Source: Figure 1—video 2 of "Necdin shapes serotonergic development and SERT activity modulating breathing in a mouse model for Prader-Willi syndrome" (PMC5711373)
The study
The authors compare wild-type mice with mice lacking Necdin (Ndn-KO), examining the development and function of brainstem 5-HT neurons and the animals' breathing.

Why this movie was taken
It is the Ndn-KO half of a pair; Figure 1—video 1 is the wild-type counterpart. It shows a living organotypic slice of embryonic mouse brainstem (thick coronal slice, 250 µm), in a single panel. Green is EYFP driven by the Pet1 promoter, an early marker of developing 5-HT neurons. Somal translocation is movement of the cell body along processes attached to the ventricular and pial surfaces. The caption says two-photon imaging at E12.5; the methods say slices from E11.5 embryos on an inverted confocal microscope, one image every 10 min for up to 15 h. The exact interval for this file is therefore unsure. No clock or scale bar is visible in the supplied frames.

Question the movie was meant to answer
In a slice without Necdin, how do the cell bodies of Pet-EYFP neurons behave over time, and if they move, along what paths and how fast?

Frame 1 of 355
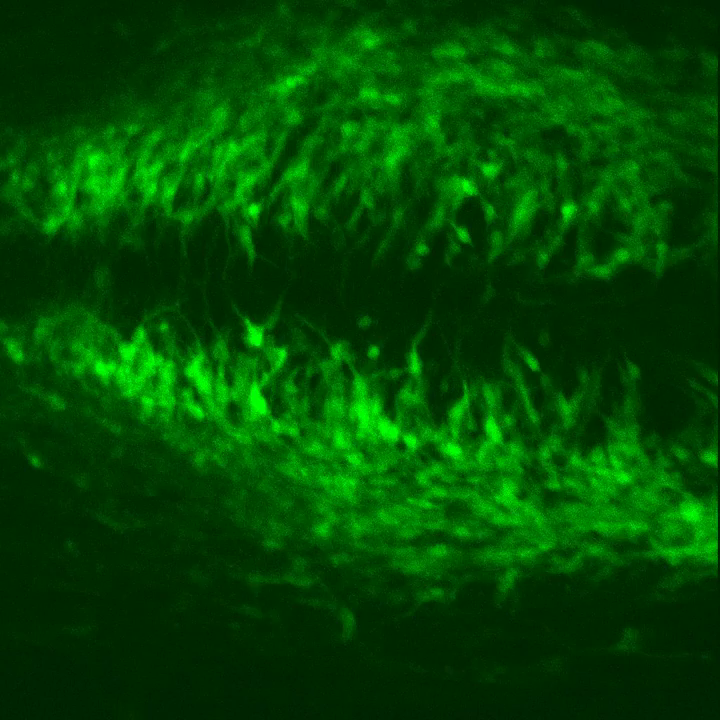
The developing 5-HT neurons of this Necdin-lacking brainstem form two dense populations, probably the left and right raphe primordia flanking the midline. Pet1-driven EYFP marks cells committed to the serotonergic fate and fills their cell bodies and processes, but leaves the radial glia and other neurons around them dark.

In normal hindbrain, early 5-HT neurons cross the neuroepithelium radially by somal translocation, reported to depend on dynamin and not to need radial glia as guides (Hawthorne and colleagues, cited in PMC5623013): the nucleus and cytoplasm are drawn along a process the cell already holds. In other neurons actomyosin and microtubule motors do the pulling, and probably here too. Necdin, a MAGE-family protein, is needed for normal migration or axon growth of several other neuron types (PMC9290590), so the movie asks whether the cell bodies still travel without it, along what paths and how fast.

At the start, many neurons already look polarised. Spindle-shaped somata bordering the weakly labelled gap lie mostly across it, and fine processes extend into it, some apparently reaching far across, which suggests the gap is tissue rather than open ventricle. One bright soma sends two diverging processes into the gap, while a few nearby cells look round, with no process resolved. Deeper in the populations, crowding hides individual outlines. This shape fits migration, but one frame cannot show movement, and neither surface is identifiable.

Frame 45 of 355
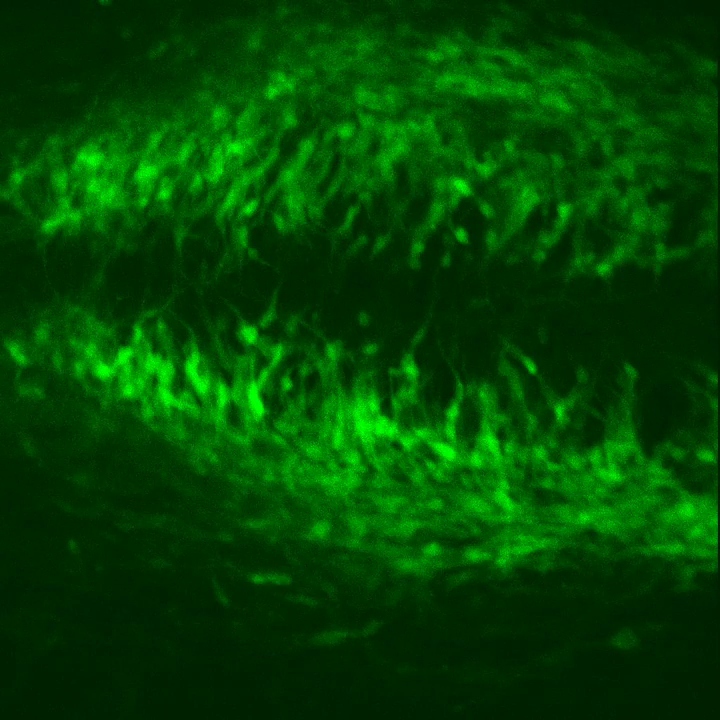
Several Necdin-lacking 5-HT neurons already translocate, most clearly among the sparse cells at the outer border of one population, away from the gap. A curved neuron rounds a bend: its soma leaves a stretch pointing away from the population and passes into a faint process already laid along the border. A second elongated soma leaves the border and follows its own thin process for three to four soma lengths until it lies beside the first, and a third slides along the border toward a compact neighbour. Their positions change smoothly from image to image along visible processes, which fits somal translocation better than a focal shift.

At the gap, on the opposite population's edge, a swelling at the base of a process moves down it by about a soma length and becomes a separate soma in the gap. Most other somata there gain little. The bright soma with two processes stays put while one process develops a thicker stretch, and a neighbouring spindle keeps its long process while shifting only slightly.

The file repeats each image four or five times, so its 355 frames hold 83 images, about 14 h if one was taken every 10 min. The long border run then took about an hour.

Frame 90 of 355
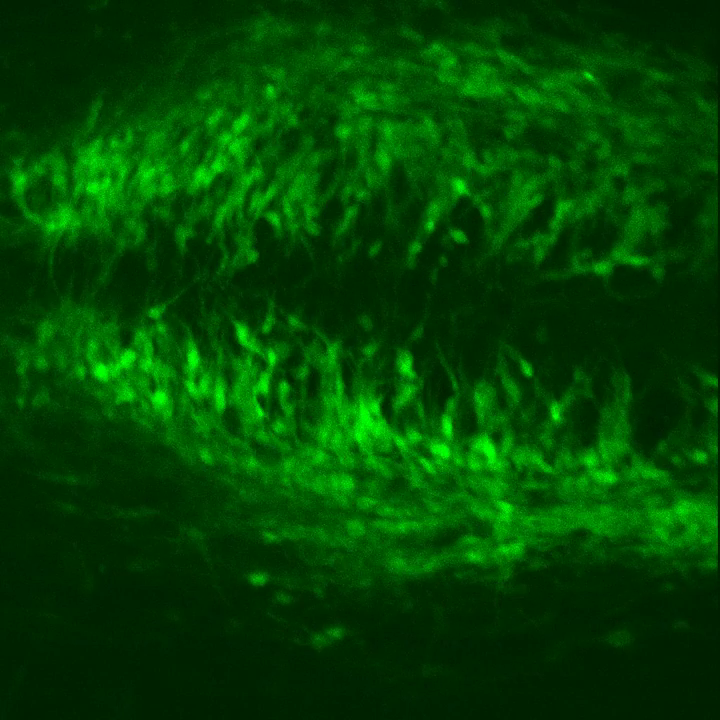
A few of these Necdin-lacking 5-HT neurons shift their cell bodies at the gap by about a soma length, while most neighbours stay near their starting positions. A soma-like swelling forms at the base of a long oblique process and advances along it into the gap. From the facing population, a triangular neuron also edges gradually into the gap. Both movements resemble somal translocation, probably with actomyosin and microtubule motors pulling the nucleus along an existing process. The two cells leave opposite sides, so both head into the gap rather than the same way through the slice.

The bright rounded soma stretches into a spindle pointing back into its population without clearly travelling. The thicker stretch beside it now looks like a separate cell, so my earlier reading of two processes from one soma is doubtful. Elsewhere, a neuron's process lies along the gap's border rather than across it.

The neurons that travelled along the outer border now stop, shorten and round up beside one another, and the small soma that had slid into the gap also holds its place. Translocation here comes in runs followed by rest, as it does in other migrating neurons.

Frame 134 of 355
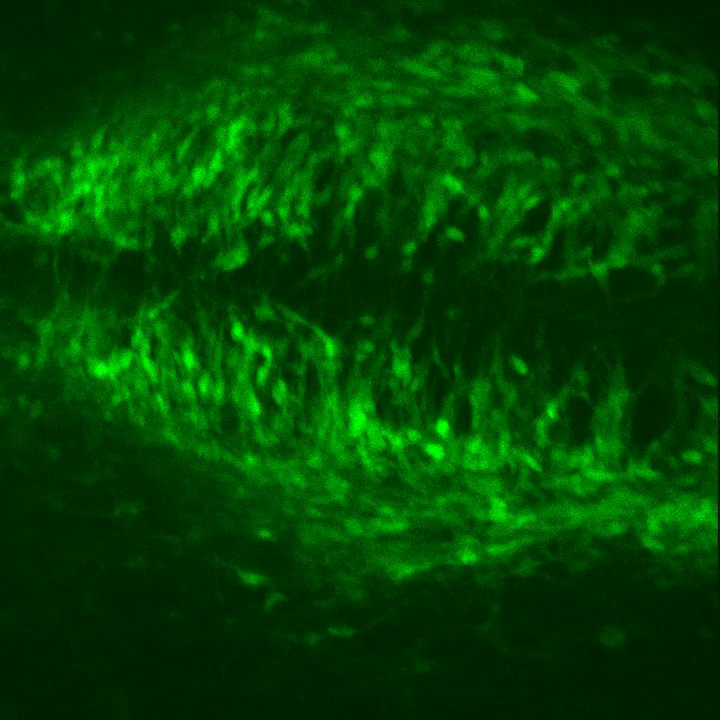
Displacement slows in these Necdin-lacking 5-HT neurons while their shape changes continue. The triangular neuron keeps easing into the gap and along it, but by only about half a soma length; it loses its strands to its own population and fills out into a broad oval, with its tapering edges harder to see. Across the gap, the soma at the base of the oblique process holds position while that process thickens, as if cytoplasm enters it without the nucleus following.

Nearby, a columnar neuron's process into the gap lengthens and thickens, and a bright soma-like swelling forms at its base. This could precede a somal advance, but none is visible yet. The neighbouring bright spindle shortens and separates from the hooked cell beside it, supporting two cells.

A faint oblique profile also appears within the gap, then stays put; it may have come into focus rather than migrated there. Slow phases are normal in somal translocation, so slowing alone is no sign of a defect.

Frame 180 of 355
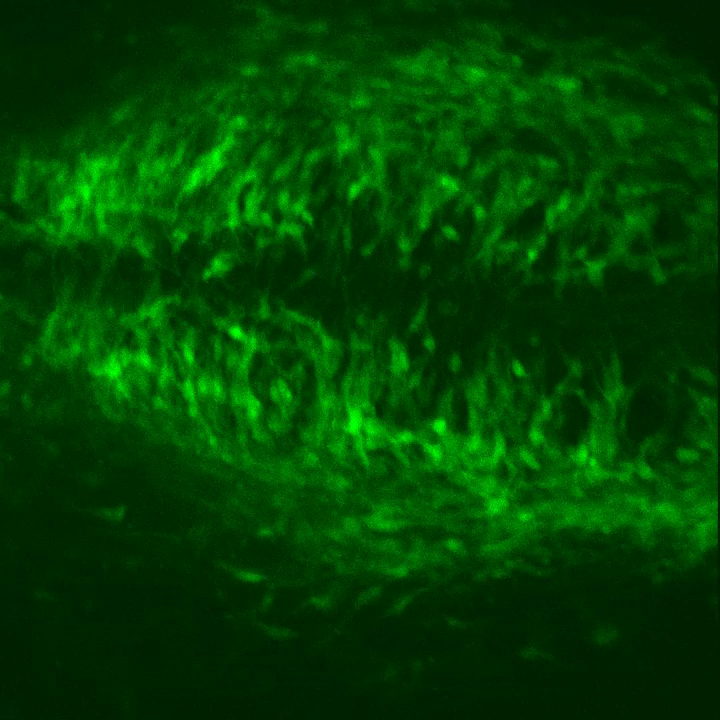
One Necdin-lacking 5-HT neuron repolarises and speeds up, while most somata still gain little ground. The oval neuron in the gap first becomes angular, then tapers into a thin leading tip aimed obliquely at the facing population. Its soma follows by most of a soma length, about twice its previous advance. Process first, soma second fits somal translocation, probably with microtubules extending the tip before actomyosin brings the nucleus forward.

Across the gap, the columnar neuron's basal swelling evens out into its thick, arching process with no clear somal advance, so the swelling did not predict translocation. The nearby oblique process becomes blunter and bent rather than carrying its soma further. The bright spindle and hooked cell become continuous, then the hook shortens step by step until only a compact soma is left at the gap side. Either one cell withdraws its trailing part, or the hook sinks out of focus.

Beyond the population's outer border, one of the paired neurons slides away along a process by more than a soma length, leaving its partner behind. Several slender profiles appear there too as the bright border band fades; they could be neurons spreading outward, but a focal shift explains both of those changes.

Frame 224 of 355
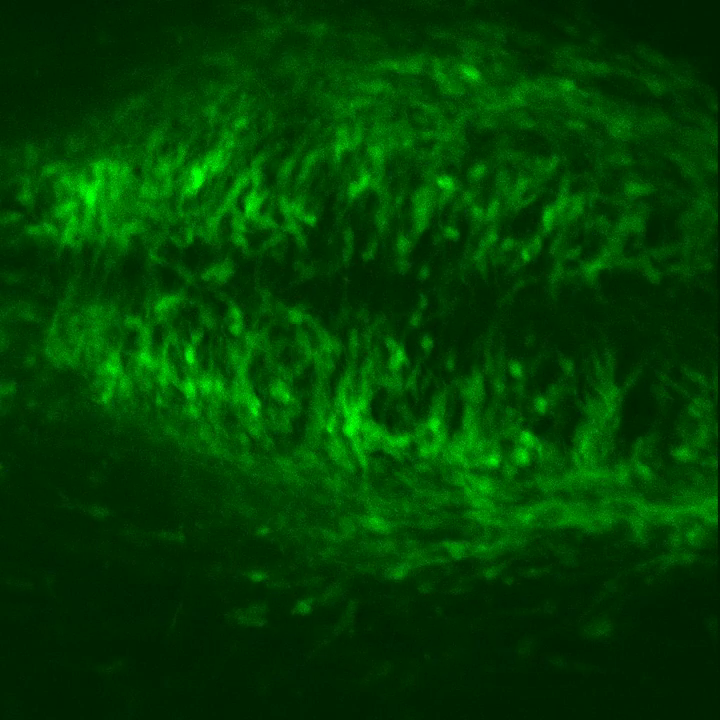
The gap neuron's soma catches up with its leading tip and then slows. The front of the cell holds its place while the soma fills the thin tip, so the tip disappears by being absorbed rather than by being withdrawn. The soma advances roughly a third of its length, mostly early, then broadens and flattens along the gap. This is how one cycle of somal translocation should end: tip out, cell body up to it, then rest. What keeps a new tip from forming cannot be seen here.

Meanwhile, Necdin-lacking neurons keep reshaping their processes. A fine process crosses the gap obliquely and becomes easier to trace, eventually appearing continuous with the curled soma that replaces the bright spindle on the facing side. It was faintly present before, so it probably filled with EYFP or came into focus rather than growing across. The soma does not follow it.

The neuron on the neighbouring oblique process compacts beside the gap, while opposite, the hooked cells give way to a long oblique profile and then a brighter, shorter one. Beyond the outer border, an isolated rounded neuron begins to edge toward the population, but the other changing profiles there still do not establish outward migration.

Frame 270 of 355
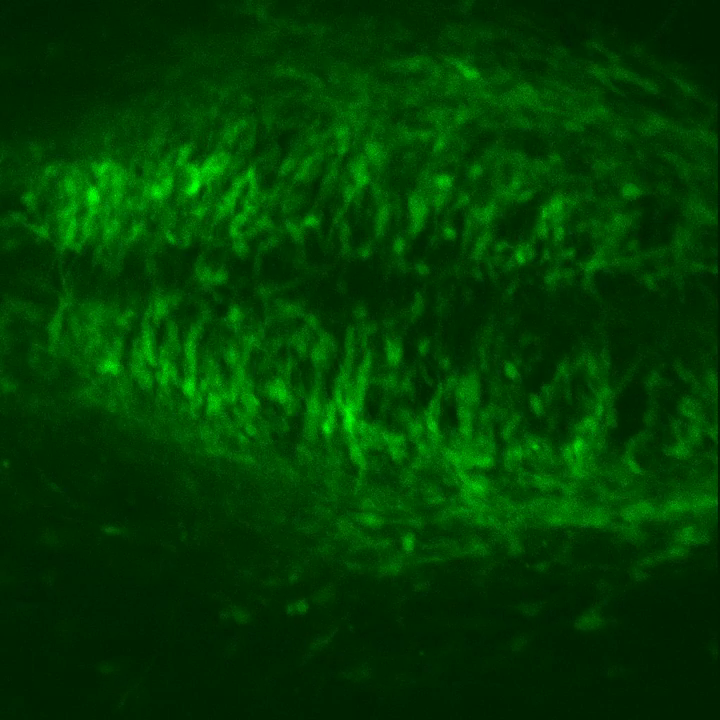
Many of these Necdin-lacking 5-HT neurons now look stretched along the axis that crosses the gap, yet most somata show little net travel. In the population facing the gap neuron, a mesh of short, rounded profiles gradually gives way to slender, roughly parallel spindles, and columns farther along it also look longer and thinner. Cells may be re-extending along the path used for somal translocation, with the cytoskeleton elongating them but not carrying the nuclei far. A slight focal shift could also replace one layer of cells with another, since the mesh fades as the spindles appear.

The gap neuron creeps on by less than half a soma length. Its flattened soma raises a short arm, becomes cup-shaped, then compacts, so it keeps probing without forming a new leading tip. The oblique process beside it fades and the curled soma opposite loses its outline, which weakens my reading of them as one continuous cell. Near the narrow end, a thin process now stands out across the gap, joined to an elongated profile on the facing side.

Beyond the outer border, the isolated neuron sends a process toward the population, and its soma moves slowly the same way.

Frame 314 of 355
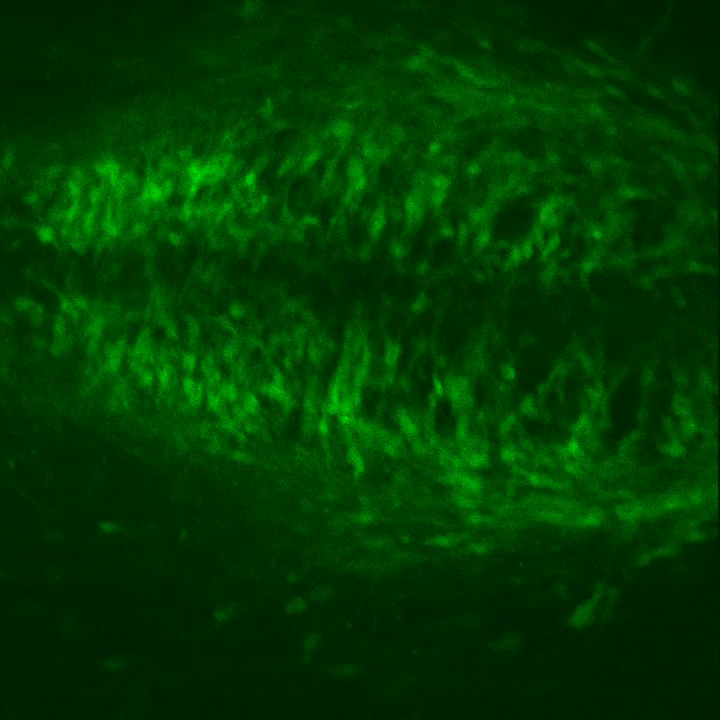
At the narrow end, what is probably one Necdin-lacking 5-HT neuron passes across the gap, the longest gap crossing so far. The thin process there thickens along its length from the gap neuron's side, its far end then lets go, and a short bright swelling slides down it and merges with the facing population. The rear of the cell covers about three soma lengths, in roughly an hour if images are 10 min apart. This looks like a squeezed soma drawn along a process already anchored on the far side; a neuron of the facing side pulling back a thick detached process would look similar.

Elsewhere the stretched shapes bring no such travel. In the population facing the gap neuron, the slender parallel spindles break up into shorter, rounder profiles in about the same places. Either the cells relax, or another layer drifts into focus; both weaken my suggestion that they were re-extending along a migration path. A second fine process becomes visible across the gap nearby, with no soma entering it.

The compact gap neuron fades where it stands, probably leaving the focal plane as overall EYFP signal dims. Beyond the outer border, the isolated neuron's process toward the population thickens and lengthens, and its soma follows by under half its length.

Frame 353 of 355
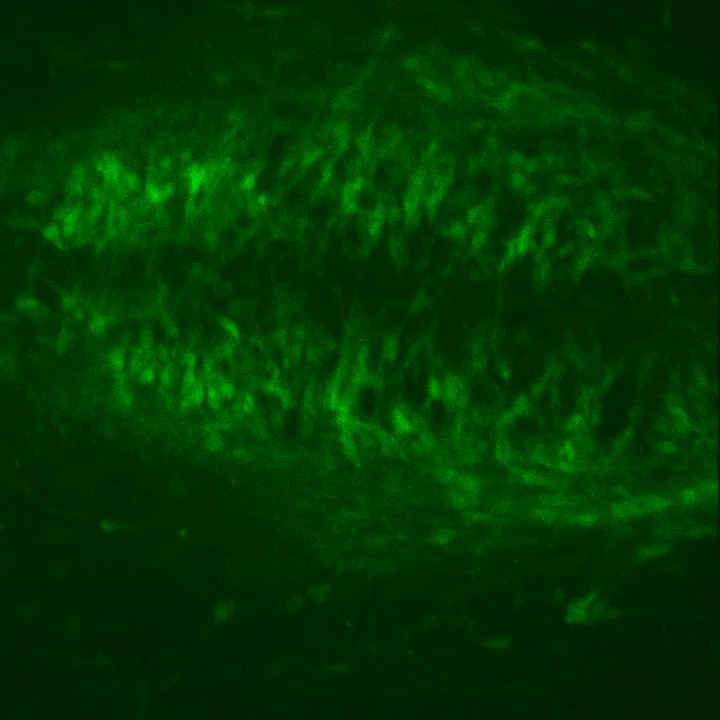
Near the end, most of these Necdin-lacking 5-HT neurons remodel more than they travel. At the gap's border, a small round soma fades in place while, just deeper in its own population, a separate thin profile thickens into a bright oblique spindle. The two coexist for several images, so this is one cell leaving the focal plane and another filling or coming into it, not one cell stretching and moving. Nearby columnar neurons thin while their bases barely move.

From the facing population, a fine process running into the gap becomes traceable beneath a cluster of slender somata, but no soma advances along it. The large unlabelled space beside that cluster narrows as another opens beside the columns; these may be vessels or EYFP-negative cells, and tissue or focal drift could explain the exchange.

The isolated neuron beyond the outer border shortens its process toward the population and its soma nearly stops. A second profile, divided from it by a thin dark line, slides down alongside it, more likely a neighbouring neuron than a new arm of the same cell. Without Necdin, then, 5-HT neurons can still translocate along processes, but only a minority are seen doing so.

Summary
In normal hindbrain, newborn 5-HT neurons move by drawing the soma along a process they already hold. In this Necdin-lacking slice, Pet1-driven EYFP marks two populations, probably left and right, facing each other across a weakly labelled gap. At frame 1 many neurons bordering the gap are already spindle-shaped across it. By frame 45 several sparse neurons at one outer border have travelled along processes, one by three to four soma lengths, and a small soma has slid into the gap. By frame 90 these rest while two somata enter the gap from opposite sides. One of them, the gap neuron, then moves slowly but without a clear stop, fastest from frame 134 to 180 when it puts out a leading tip, and covers about two soma lengths before it fades by frame 314. Between frames 270 and 314 a swelling, probably a soma, crosses the gap at the narrow end. Most other somata reshape with little net travel, and at frame 353 the two populations and the gap remain, as EYFP dims. The 355 frames hold 83 distinct images, about 14 h if one was taken every 10 min.

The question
The movie answers this in part. Most Pet-EYFP somata that can be followed stay near their starting positions, but a minority translocate. They go along visible processes: across or obliquely into the gap, or along the outer border. Speeds differ widely. At 10 min per image, the fastest border neuron and the narrow-end crossing cover about three soma lengths in an hour, while the gap neuron takes about eight hours for two. Without a scale bar, soma lengths are the only safe unit. The ventricular and pial surfaces cannot be identified, so movement cannot be called radial. The slice also slides along the gap by about a soma length over the movie. Automatic tracking of the paired wild-type movie gives similar typical displacements, with large ones slightly commoner in wild type. With one slice each, unknown scales and easily lost fast cells, that neither shows nor rules out a reduction by Necdin loss.

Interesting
1. The gap neuron shows a full cycle: a tip extends, the soma fills it, and the cell slows (frames 134–224). Other cells thicken or lengthen a process without the soma following (frames 90–180). Nuclear pulling may fail to engage in some cells, though normal rest is possible. I am fairly sure of the cycle and unsure why others do not start one. Imaging nucleus, centrosome and actomyosin in both genotypes, then restoring Necdin in single cells, would test it.

2. Neurons near the gap lie mostly across it, whereas those in the outer band lie largely along it (clear in frames 90 and 270). They may switch from radial to tangential orientation as they settle. One border neuron was seen rounding such a bend (frames 1–45). I am fairly sure of the pattern, but one turning cell does not establish the rule. Sparse labelling, birth-dating and radial-glia staining would test it.

3. Rounded EYFP-negative spaces sit among the neurons, sometimes bordered by curved cells (frames 90, 180 and 353). They could be vessels that guide or block migration, or unlabelled cell groups. I am unsure, since focus changes them. Endothelial labelling with three-dimensional tracking would tell.

